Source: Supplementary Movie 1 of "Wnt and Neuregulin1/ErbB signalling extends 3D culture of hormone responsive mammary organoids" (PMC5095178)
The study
The authors grow mouse mammary epithelial cells in three dimensions in growth-factor reduced Matrigel. They test how different added factors, including Neuregulin 1 (an EGF-family ligand of ErbB receptors) and R-spondin 1 (a Wnt signalling potentiator), affect the cultures.

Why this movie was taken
It follows living organoids in basal medium with Noggin (100 ng/ml) and Neuregulin 1 (100 ng/ml), without R-spondin 1. It is the comparison for a second movie in which R-spondin 1 is also added. Filming began after 16 days in culture. Single panel, greyscale transmitted light on an inverted DIC microscope, 10x; no fluorescent marker or dye is mentioned, and individual cell types are not marked. One image per hour for about 96 h, played at 15 frames per second; the file seems to repeat frames (194 frames, about 102 distinct). No printed clock or scale bar is visible in the first and last frames. The mouse strain is not stated for this movie.

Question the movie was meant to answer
How do the size, shape and position of an organoid in this medium behave over about four days?

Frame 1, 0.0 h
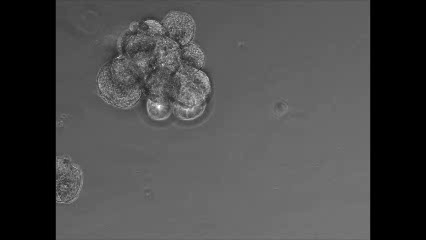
The mammary epithelium has built a multilobed organoid after 16 days in Matrigel, with roughly ten rounded buds packed around a common core and separated by deep clefts. In the gland, luminal cells line the ducts and alveoli, and contractile basal (myoepithelial) cells wrap them against a basement membrane. Mammary organoids can reproduce this bilayer, but nothing here is labelled, so I can't assign cells to either layer.

Neuregulin 1 binds ErbB3 and ErbB4, which typically pair with ErbB2 and drive PI3K–Akt and MAPK signalling, supporting growth and survival. Noggin blocks BMP ligands. Without R-spondin 1, the cells lack the added factor that keeps Frizzled receptors on the surface and amplifies Wnt signals, so the movie asks how the organoid grows, changes shape and moves without that boost.

At the start the epithelium looks cohesive: its buds have smooth, convex margins, and few loose fragments surround them, arguing against widespread breakdown. The buds probably arose by local proliferation and folding, though fusion of neighbouring organoids could also contribute. They overlap at different depths; the two bright lower ones are probably out of focus rather than different in cell type. Dense, granular tissue hides any lumens. A second organoid, cut off by the field edge, appears rounder.

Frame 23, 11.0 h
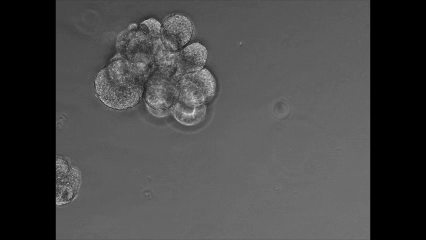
The organoid is remodelling gradually in place. Its buds shift against one another and some bulge outward while the epithelium stays cohesive. The large bud at one flank and the paired buds opposite extend a little further into the Matrigel, widening the whole organoid by somewhat under a tenth. The small bud on that opposite side protrudes more and rounds up, with a sharper cleft beside the topmost bud, which itself barely enlarges. A central bud slides or swells across one of the bright, out-of-focus buds, so that bud's apparent shrinkage is overlap, not regression.

Neuregulin-driven proliferation probably contributes, but so could cell rearrangement, lumen fluid or slow tilting of buds in depth; no individual divisions can be resolved. Nearby specks hold position, so these are relative movements of tissue, not stage drift. The second organoid, earlier described as rounder, now shows a notch between lobes, from either folding or rotation.

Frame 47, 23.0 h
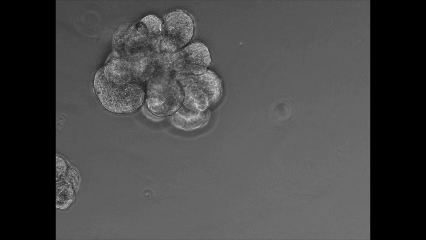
The organoid is now expanding on nearly all sides, gaining roughly 6–8% in both length and width while its epithelium stays cohesive. The topmost bud, nearly static before, pushes outward and elongates slightly, and its small neighbour protrudes further. The central lower bud enlarges steadily and spreads across the adjacent paired buds, whose surface now shows an extra small lobe, either a new fold or a lobe rotating into view. The bright bud beneath broadens more than it extends.

This spread favours net growth over tilting alone, since tilting would usually shorten some profiles as it lengthened others. Neuregulin-driven proliferation is the likely source, though luminal fluid could contribute. Existing buds mostly swell rather than lengthen into ducts, as if cells are being added across each bud rather than at an elongating tip.

The second organoid keeps reshaping its lobes without clearly spreading outward, so rotation remains possible there. Most nearby specks still hold position, and the main organoid stays anchored in the gel.

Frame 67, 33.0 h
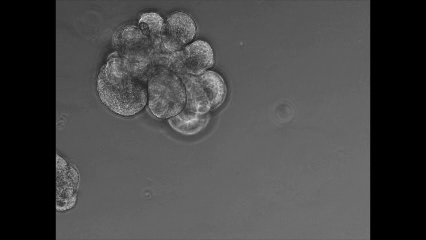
The organoid is now rearranging and shifting its buds more than enlarging. Both flanks move in the same direction by roughly 3% of its width, leaving that width nearly unchanged, while length increases only about 2–3%. Nearby specks move less, so earlier anchoring was not absolute: the epithelium creeps or tilts slightly within a gel that may itself be yielding.

The central lower bud gradually acquires a complete, sharp oval outline and covers the pale lobe behind it. It probably rounds up or rotates into focus, since it barely widens. The lateral bud above the paired buds protrudes and becomes more distinct, and the small upper bud also extends. Local growth, cell rearrangement or actomyosin tension could each produce this rounding. The bright lower bud extends modestly, and its inner bright line could be a narrow lumen or a fold, but optics alone could also create it.

The epithelium remains cohesive, with no ductal elongation. The second organoid's inner lobe boundaries fade without clear spreading, consistent with rotation or focus change.

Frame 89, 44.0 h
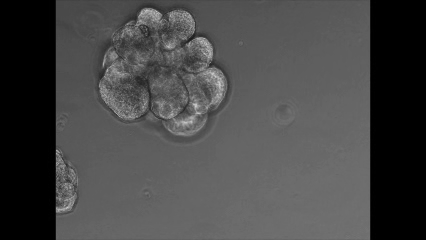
The organoid is expanding again while its buds rearrange around a cohesive core: its projected area rises about 7%, more than in the previous ten hours, as length gains about 5% and width barely changes. On one flank, a small, smooth bud gradually emerges between the large bud and the lobe above it, which adds to that area. Part of its edge was already visible and the large bud slides away from it, so it is probably an older lobe being uncovered, though it also protrudes slightly and may be growing. The small upper bud extends outward, while the lower bright bud shifts toward the large bud and widens by roughly a tenth. The organoid as a whole turns by no more than a degree or so in the image plane, so the buds slide past one another or tilt in depth rather than revolving together.

That lower bud now shows radial striations between its outer margin and an inner bright arc. This resembles tall epithelial cells around a narrow cavity, strengthening the lumen interpretation over a purely optical line without proving it. Added cells, cell motility or contractility could each shift the buds; none is resolved here.

The second organoid's lobe boundaries reappear without outward spread, again fitting rotation or changing depth.

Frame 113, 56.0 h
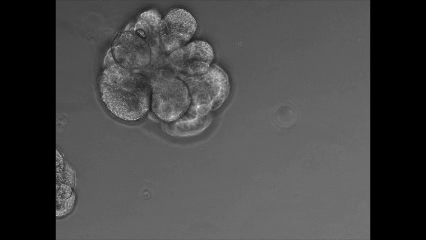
The organoid has nearly stopped widening and keeps repacking its buds: overall length is unchanged and width rises only about 1%, within measurement uncertainty. The lobe above the large bud slides toward it and gains a nearly complete round outline by about 54 h, exposing another lobe behind and covering part of the small bud uncovered earlier. Shape change and movement through focus probably both contribute. The large bud also rounds up, losing its angular shoulder.

Opposite, the lateral bud leans toward the paired buds and a small lobe appears at its base from about 48 h, perhaps a new fold, perhaps an older lobe turning into view. The lower bright bud spreads sideways as neighbours overlap it; its inner arc persists, still consistent with a lumen.

Little net expansion alongside rounding fits cell rearrangement or cortical tension better than rapid growth, though division balanced by cell loss, or growth in depth, remains possible. The second organoid's lower lobe rounds up and extends while its flank retreats, indicating reshaping or rotation.

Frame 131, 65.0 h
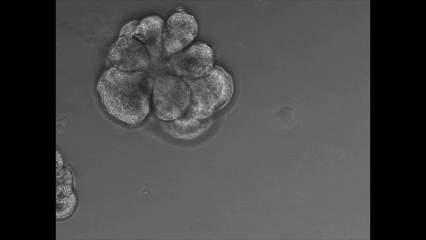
The organoid widens again, by about 3–5%, but its length hardly changes and its projected area rises only 1–2%, so its buds are being redistributed around the core more than enlarged. The large bud and the paired buds opposite push outward, while the topmost bud and its small neighbour retreat toward the core, exposing a lobe behind them. The topmost bud tapers toward the core, and the groove between it and the lateral bud becomes deeper and darker, so the buds are separating more clearly. Nearby specks scarcely move, ruling out stage drift; tissue turning, perhaps with local growth, fits best.

The large bud loses its recent roundness: an angular shoulder returns around 60 h and the bud lengthens, so its rounding was reversible. The small lobe at the lateral bud's base fades from about 60 h, leaving one smooth bud by 65 h. That weakens the new-fold idea and favours a lobe turning through view, although a fold could have flattened.

Radial striations sharpen in the lower bud, and one of the paired buds shows a bright arc parallel to its margin, both consistent with a tall epithelial wall, possibly around a lumen. The epithelium stays cohesive and no ducts elongate.

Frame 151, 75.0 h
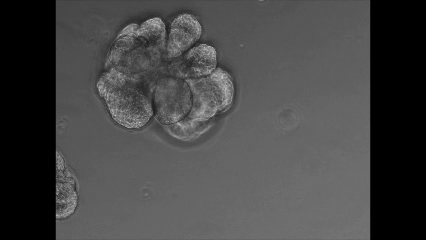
The organoid keeps repacking its buds with almost no net growth: its width rises at most about 2% and its projected area changes by no more than that. Clefts between the upper buds deepen markedly. The groove between the topmost bud and its small neighbour, faint at 65 h, is dark and runs toward the core by about 70 h, leaving both buds petal-like. Contractile basal cells or cell rearrangement could draw in such a cleft, or tilting could expose it.

The lobe above the large bud loses its sharp round outline between about 68 and 70 h, and overlapping contours replace it, so it probably turned out of focus or slid among neighbours rather than dissolving.

The large bud's outer shoulder becomes pointed by about 70 h, and by 75 h a notch separates a small knob from the main bulge, which shifts away from the lobe above. The knob is not the small bud uncovered around 44 h, because a thin crescent of that bud still shows beside the lobe above. It could be a new cleft in the large bud or a lobe behind it sliding out.

The topmost and lateral buds lean outward a little more than nearby specks drift. The arc in the paired buds fades, so its link to a lumen remains weak. The second organoid's lower lobes give way to one larger, smooth lobe, consistent with rotation or reshaping.

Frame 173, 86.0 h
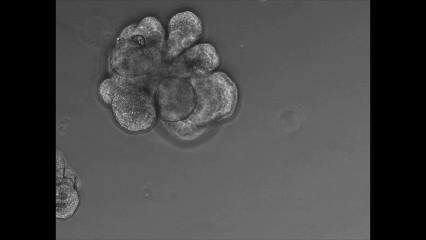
The organoid keeps reshaping its buds around the core with almost no net growth: its width is unchanged and its projected area rises by only about 1–2%. The large bud's knob becomes a distinct, round small bud by 86 h, as the main bulge slides toward the central bud and rounds up again. It emerges from the large bud's own shoulder, while the crescent of the bud uncovered around 44 h stays visible beside the lobe above, so these are two separate structures. The large bud may be splitting at a deepening cleft, or two overlapping lobes may be sliding apart; cell layers would have to be seen to tell.

The lobe above regains its round outline after about 80 h, supporting movement through focus rather than loss. The central bud shortens and widens into a near-circle, reversing its earlier lengthening, which suggests rearrangement, tension or tilting more than added cells. The topmost bud extends slightly and acquires an internal bright contour, perhaps a fold, overlapping lobe or lumen edge.

Among the upper lobes, a small dark-rimmed oval that has been there since the first hours sharpens again after blurring around 70–75 h; it could be a cavity, a tiny lobe or extruded cells. The epithelium stays cohesive, without ductal elongation.

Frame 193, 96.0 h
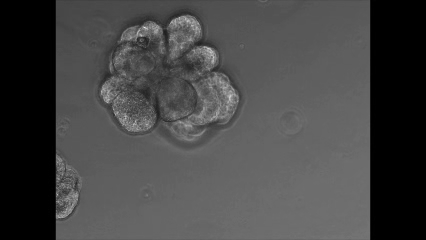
The organoid ends the movie still reshaping, with no net growth: its width is unchanged, its length falls about 2–3% and its projected area slips by about 1%. The topmost bud shortens and rounds up, and it and its upper neighbours retreat toward the core while nearby specks barely move. Tilting, cortical tension or cell rearrangement could each pull them in. The internal contour of the topmost bud also fades, arguing against a stable lumen there.

The large bud lengthens obliquely, and the line between it and the small bud at its shoulder runs deeper toward the core, so more of the small bud is exposed. This fits a cleft that is still deepening or two lobes sliding apart. The outer paired bud gains a scalloped edge, from new folding or overlapping lobes separating. The dark-rimmed oval becomes smaller and rounder as it moves with the upper lobes, consistent with a tiny cavity or an attached cell cluster.

Over four days, the epithelium made about half of its gain in projected area in the first day and most of the rest by 44 h, then mainly repacked its buds. It stayed cohesive and made no ductal outgrowth, while its outline advanced mostly toward the paired and lower buds. This movie alone cannot show whether missing R-spondin 1 causes that pattern.

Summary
Mammary epithelial cells adhere into a cohesive, multilobed organoid supported by Matrigel. Neuregulin 1 is known to promote epithelial growth and survival through ErbB receptors, while Noggin blocks BMP ligands; neither pathway is visible here.

At 0 h the organoid already carries overlapping rounded buds. By 23 h it is about 14% wider and 11% longer, so existing buds are swelling, probably through cell proliferation, possibly helped by luminal fluid. Expansion then slows: projected area rises another tenth or so by 44 h, mostly through added length. Between 56 and 75 h width rises about 3–7% while length stays level. From 75 to 96 h it gains almost nothing.

Throughout, buds slide, tilt, overlap and reappear. A small lobe above the large bud is uncovered around 44 h and later shrinks to a thin crescent. A second small bud separates from the large bud's shoulder from about 70 h and is round by 86 h. Clefts between the upper buds deepen mainly from about 60 to 80 h and converge on the core. The epithelium stays cohesive and no ducts elongate.

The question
Partly answered. Size: between 0 and 96 h width rises about 24%, length about 17% and projected area about 40%; roughly half the area is gained by 23 h and more than four fifths by 44 h. Shape: the organoid stays multilobed while its buds rearrange (23, 56, 75 and 96 h).

Position: the centroid of its outline shifts by about an eighth of its starting width. Much of this is one-sided expansion: the far margins of the large and topmost buds end close to where they began, while the margins of the paired and lower buds advance. Tissue inside also drifts that way. Two small specks hardly move, a third near the field edge moves somewhat, and an out-of-focus body shifts in a similar direction and distance, so gel movement could carry the organoid; active migration is unproven. Net rotation in the image plane is only a few degrees.

Volume and tilt in depth remain uncertain in one focal plane. In the companion movie with R-spondin 1, one organoid at least doubles its projected area over a similar time, and one bud extends far out of the field. One complete organoid per condition, different at the start, cannot show that R-spondin 1 causes the difference.

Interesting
1. The upper and lateral buds become more petal-like, with clear clefts by about 70 h. Contractile basal cells might tighten the clefts, or growth and turning might expose them. In human mammary organoids in floating collagen gels, blocking myosin II or ROCK prevents alveolar shaping [PMC4582177]; whether that applies in Matrigel is unknown. The change is clear; its cause is not. Image keratin 14, smooth-muscle actin and membranes in 3D, and test ROCK or myosin inhibition.

2. The lower bud shows an inner arc and radial striations (clearest at 44–65 h), as tall cells around a lumen would. A small dark-rimmed oval also stays with the upper lobes from the first hours to the end, blurring only around 70–75 h; it could be a cavity or extruded cells. Confidence is moderate for the lumen, low for the oval. Stain ZO-1, apical actin and cleaved caspase-3 in confocal stacks.

3. The organoid and the distant out-of-focus body drift together, suggesting the gel flows or deforms, perhaps at only some depths. Confidence is low to moderate, because only one body moves this far and its changing blur means it also changes depth. Track beads embedded at several depths, with and without organoids.

